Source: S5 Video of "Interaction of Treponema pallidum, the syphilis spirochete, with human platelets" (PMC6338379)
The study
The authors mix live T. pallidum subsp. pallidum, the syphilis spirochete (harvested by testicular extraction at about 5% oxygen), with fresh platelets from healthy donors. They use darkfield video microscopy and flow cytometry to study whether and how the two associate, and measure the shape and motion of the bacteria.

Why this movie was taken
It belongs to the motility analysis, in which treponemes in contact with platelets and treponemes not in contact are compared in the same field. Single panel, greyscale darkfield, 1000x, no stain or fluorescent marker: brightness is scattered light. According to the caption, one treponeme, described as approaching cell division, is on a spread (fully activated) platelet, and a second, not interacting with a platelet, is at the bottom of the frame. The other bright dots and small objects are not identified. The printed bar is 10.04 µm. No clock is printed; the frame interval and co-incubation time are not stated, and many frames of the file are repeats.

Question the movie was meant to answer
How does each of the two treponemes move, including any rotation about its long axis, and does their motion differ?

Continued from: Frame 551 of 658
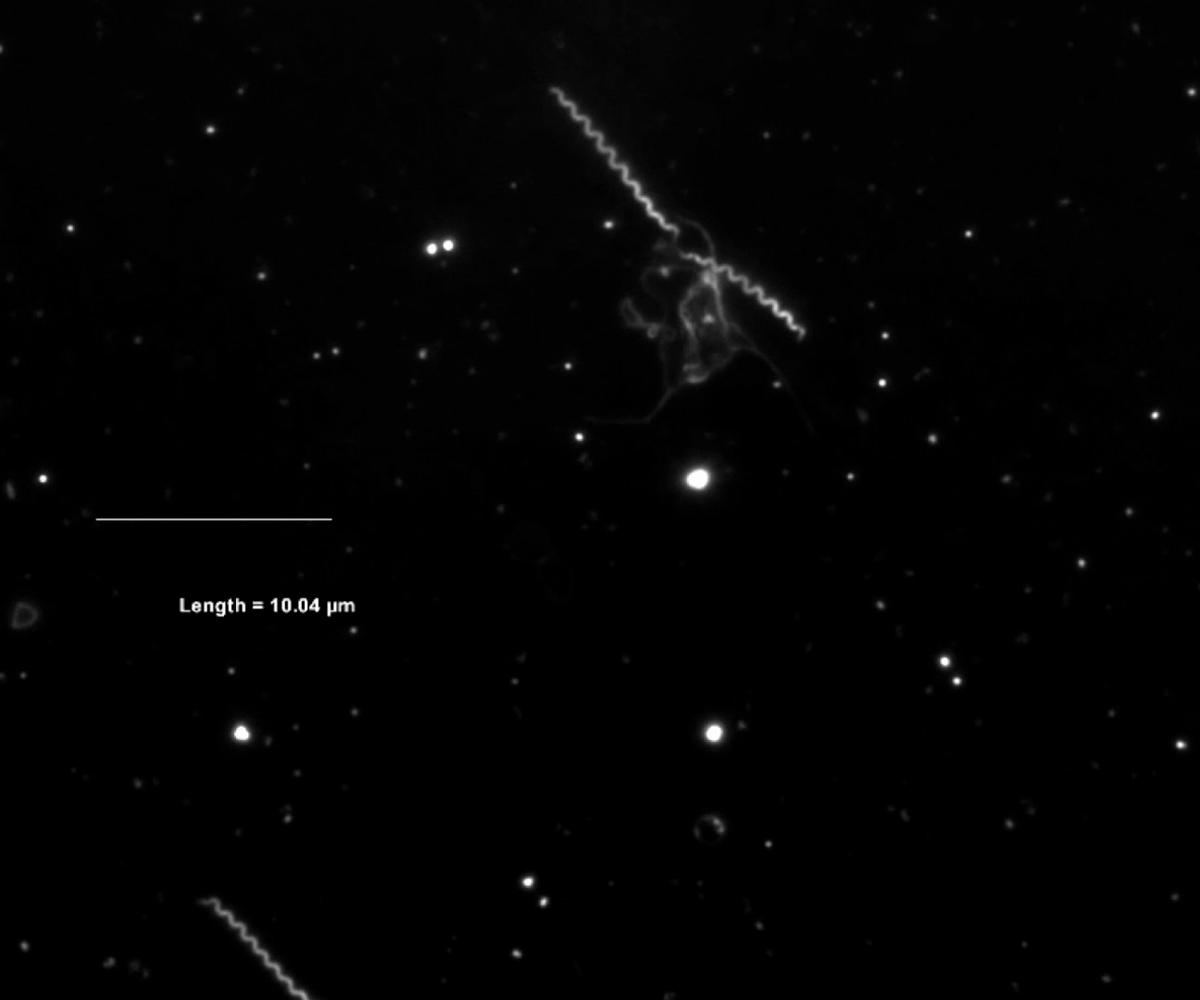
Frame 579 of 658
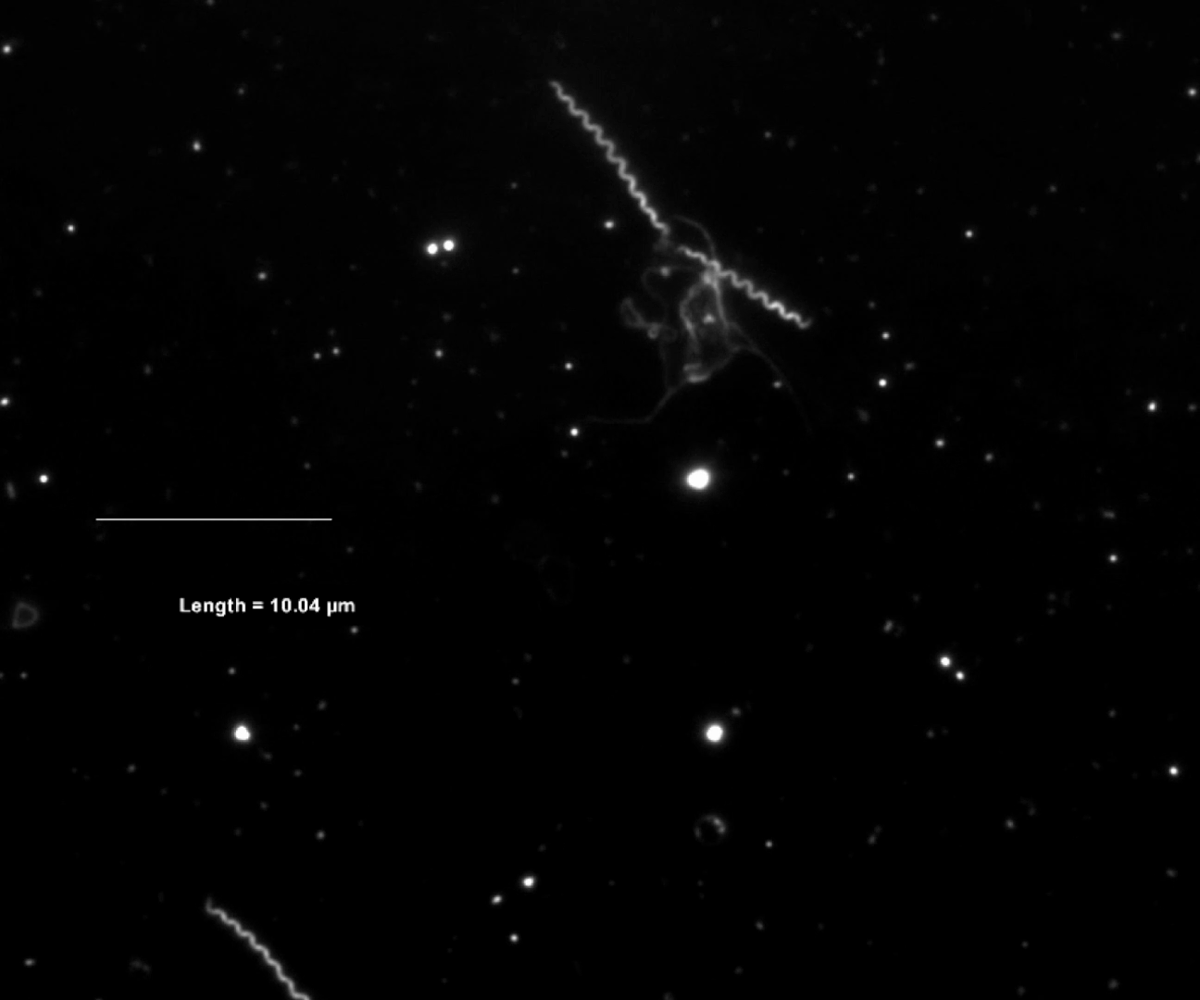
The free treponeme stops its steady one-way turning and begins to reverse. Its crests advance a little farther from the tip, stall, then creep back toward it by about a third of a wavelength. Its body bows to one side before the stall, straightens, then bows to the opposite side by the end, and the tip bend also changes direction. Slowing and reversal of the flagellar motors could do this; spirochete motors are known to turn both ways (PMC7225975), but a change in load or a tether would also be possible. Its tip draws in by about 0.4 µm from its farthest point.

The dividing treponeme does not share the pause: crests continue down both arms toward the division link, roughly one and a half wavelengths each. Some steps between images are large here, so the counts are approximate. The inner end of the outer arm swings out, in and out again by about 0.7 µm. The free tip of the platelet-side arm shifts by up to about 0.4 µm as its arch relaxes. That these waves run on while the free cell reverses shows that the free cell's pause is its own and not a shared flow or a recording fault.

The platelet's folds and filopodia stay still.

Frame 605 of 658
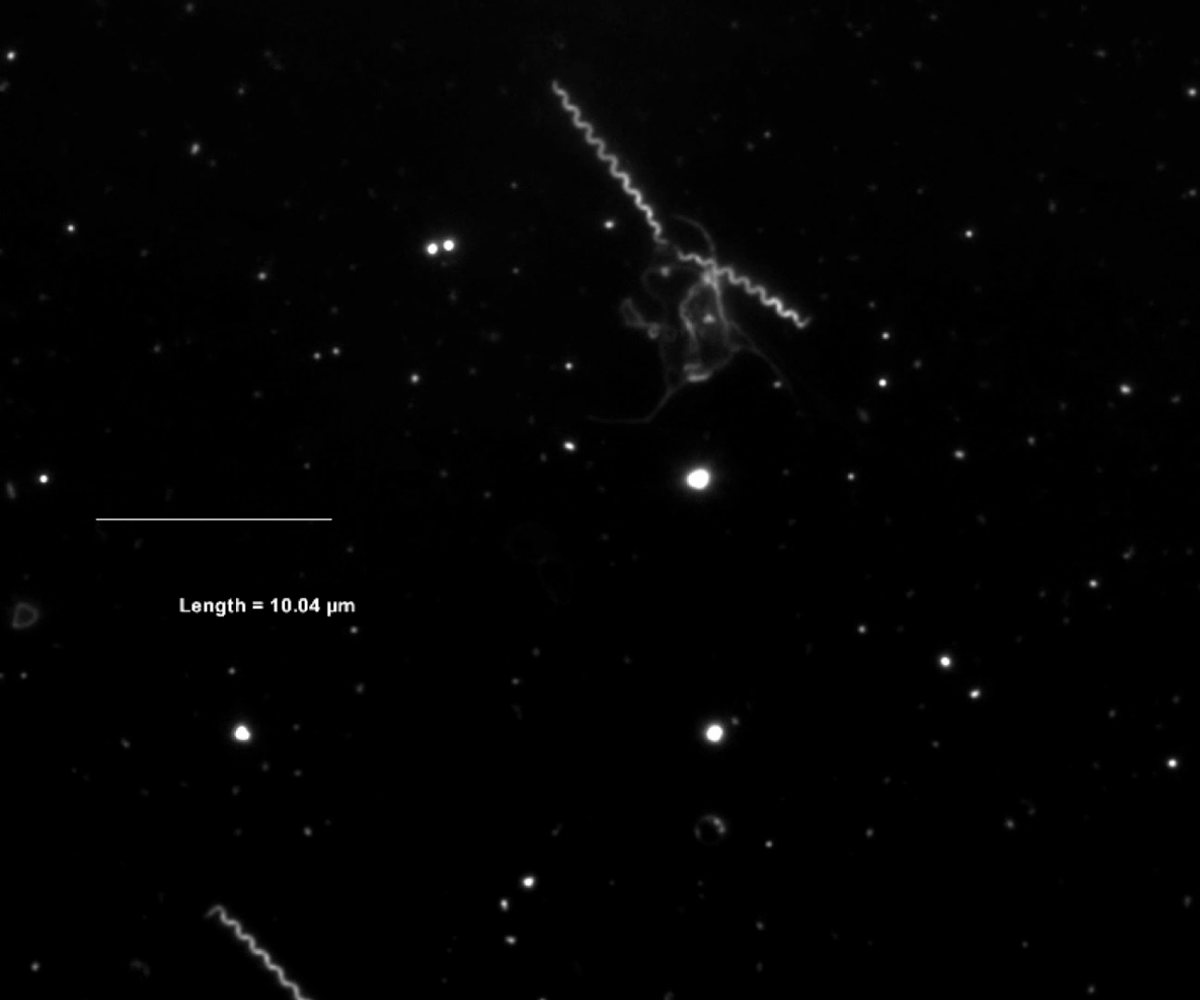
The free treponeme reverses again and resumes turning in its earlier direction. Its crests creep slightly farther back toward the tip, pause, then run away from the tip once more. Its body loses its bow, and the tip bend changes side and deepens into a small hook, shortening its reach by about 0.3 µm. The hook forms as the forward waves restart, so renewed torque at that end probably bends it.

The dividing treponeme keeps cycling. Crests in the outer arm advance between one and two wavelengths toward the division link, while its inner end swings out by about 0.6 µm, returns, then swings out again and stays there. The platelet-side arm arches near its inner end on both outward swings and straightens when its partner comes in, so for this short time the halves look in step. Two separately driven halves turning at different rates would fall into step now and then, so this does not by itself show torque passing through the link. The platelet-side crests still shift, but one step between images is too large to count them with confidence.

The platelet's folds stay still. Neither cell travels.

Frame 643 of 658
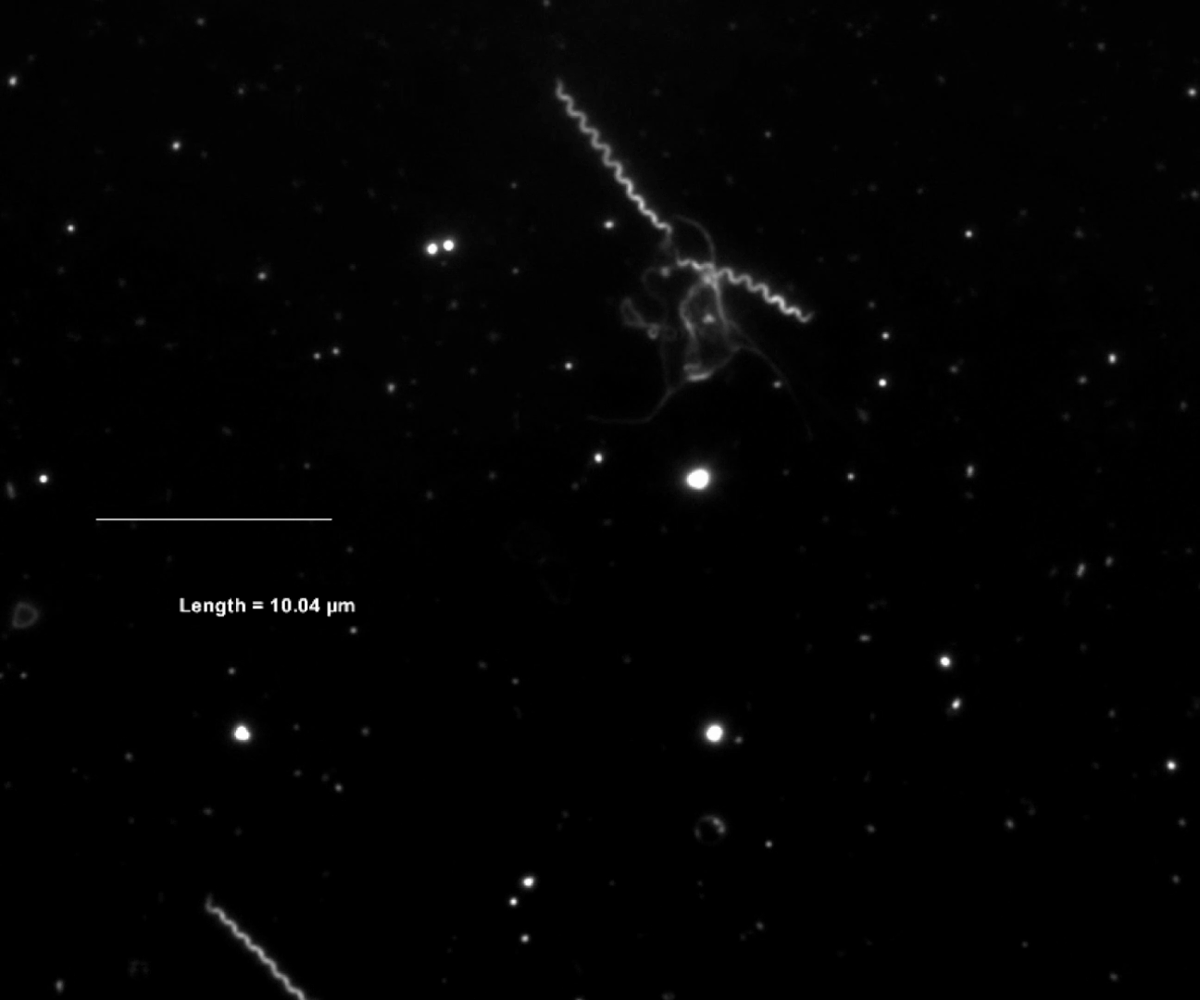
The free treponeme is turning steadily again: its crests run about one and a half wavelengths away from the tip, and the small tip bend swings repeatedly from side to side as they pass. Its terminal hook opens early and the end reaches about 0.5 µm farther, so the hook was not the start of recoiling into a ring. The body then stays nearly straight. The pause and reversal before this were therefore temporary.

The two halves of the dividing treponeme are out of step again. The inner end of the outer arm swings in, out, in, out and in by up to about 0.6 µm, its far tip staying near the same place. The platelet-side arm ends arched while its partner is in, the reverse of the last interval. Crests in both arms still head for the division link, about two wavelengths on the platelet side; the outer count is uncertain because some steps between images are large. The brief agreement before this was probably chance alignment of two separately driven halves.

The platelet's folds stay put; the arching filopodium varies in how clearly its far end shows, probably tilting through focus rather than growing. Neither cell travels.

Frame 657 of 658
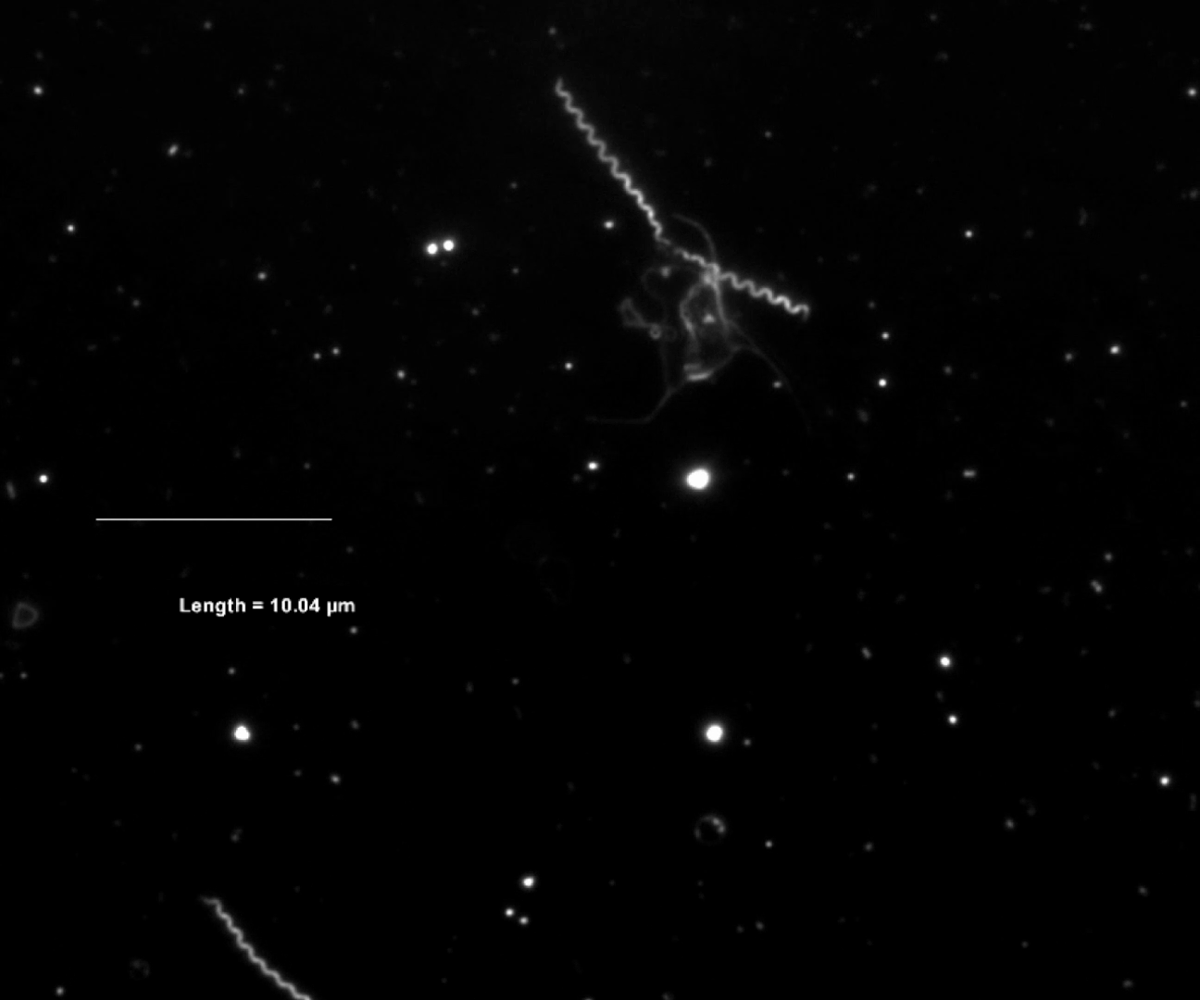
Both treponemes end the movie still turning in place. The arm on the platelet reverses its curve: it starts arched, passes through a nearly straight shape, then bends the opposite way, its free tip moving up to about 0.4 µm. About three-quarters of a wavelength passes down it toward the division link meanwhile, so this reversal is what a bent, turning half should show. Its crossing of the platelet margin barely shifts, so this point may act as a pivot, perhaps a contact.

The outer arm also sends about three-quarters of a wavelength toward the link, and its inner end swings out by about 0.4 µm and stays out. The link then shows as a continuous strand, so the halves remain joined although their waves still oppose each other.

The free treponeme advances its crests about half a wavelength away from the tip; its tip bend changes side and its body bows without recoiling. Both cells turn at the end, the free one in a single direction over its visible part and the dividing one in two opposed halves. Division state or tethering out of view could explain that difference as well as platelet contact. Helix handedness and true rate remain unresolved.

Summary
*T. pallidum* moves by turning periplasmic flagella inside its outer membrane, which sends waves along the cell. Here two treponemes stay active from frame 227 to 657 without sustained travel; no clock is available.

The dividing cell lies across the margin of a spread platelet, its two arms probably daughters joined by a thin, flexible link. Waves run from each free tip toward that link almost throughout, roughly 27 wavelengths in the outer arm and 21 in the platelet-side arm, so the two halves oppose each other. The outer arm's inner end swings by about 0.7 µm and the platelet-side arm arches and straightens, each following the waves in its own arm. The platelet-side arm arches most by 533.

The free cell first curls its end into a ring and reopens it, its waves shifting back and forth by up to about half a wavelength (227–457). It then uncurls (461–489), its waves flattening to half their height and shortening from about 1.0 to 0.8 µm. From there they run steadily away from the tip, with one reversal at about 565–591.

The platelet's folds stay still, so the treponemes probably power these movements themselves.

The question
The movie largely answers how they move: both carry travelling waves while staying in place. In the dividing cell the waves run one way in each half, toward the division link, and bent parts sweep round in time with them. Long-axis rotation, or the equivalent gyration of a helical body, explains this best; bending waves seen in projection remain possible. If both halves share one helix handedness, they turn oppositely about a common axis.

The free cell differs: it first turns or slides partly back and forth, then turns continuously, with its tip bend flipping sides. After 465 about six wavelengths pass, roughly half as many as in the outer arm over the same time. Counts are approximate because some steps between images are large. True rates and handedness remain unknown.

Platelet contact does not stop movement. Whether it changes movement cannot be judged from one cell each, differing in division state, with the free cell's other end out of view. In another movie of this study (S6), some treponemes off platelets cross the field, so this free cell is probably also held.

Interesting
1. The dividing cell's halves drive waves toward each other, at different rates. If waves push each half outward, the daughters pull against one another and stretch the link, which could both stall the pair and help it separate. In an undivided spirochete the motors at the two ends must turn in opposite senses to roll the body one way (PMC7225975); here each half behaves like its own swimmer. Confidence is high for the opposed waves, low for the pulling. Fast imaging of link length through division, with cryo-electron tomography of the site, could test it.

2. The halves' swings follow their own waves and show no fixed relation to each other, so apparent agreement near 605 is probably chance. The link must bend or swivel freely, or the waves must pass without rolling the cell wall. Confidence is moderate. A surface mark on each half would tell rolling from gyration.

3. The free cell changes waveform when its motion becomes continuous, then reverses once without recoiling. A motor switch, load change or released tether could do this. Confidence is high for the change, low for the cause. Whole-cell, high-speed imaging of both poles could separate these.

4. Waves continue in the platelet-side arm on both sides of the platelet margin without dragging the folds (507, 657). Any adhesion is therefore local and swivelling, or the arm merely overlaps. Confidence is low. Gentle flow or optical-trap pulling could test for a bond.

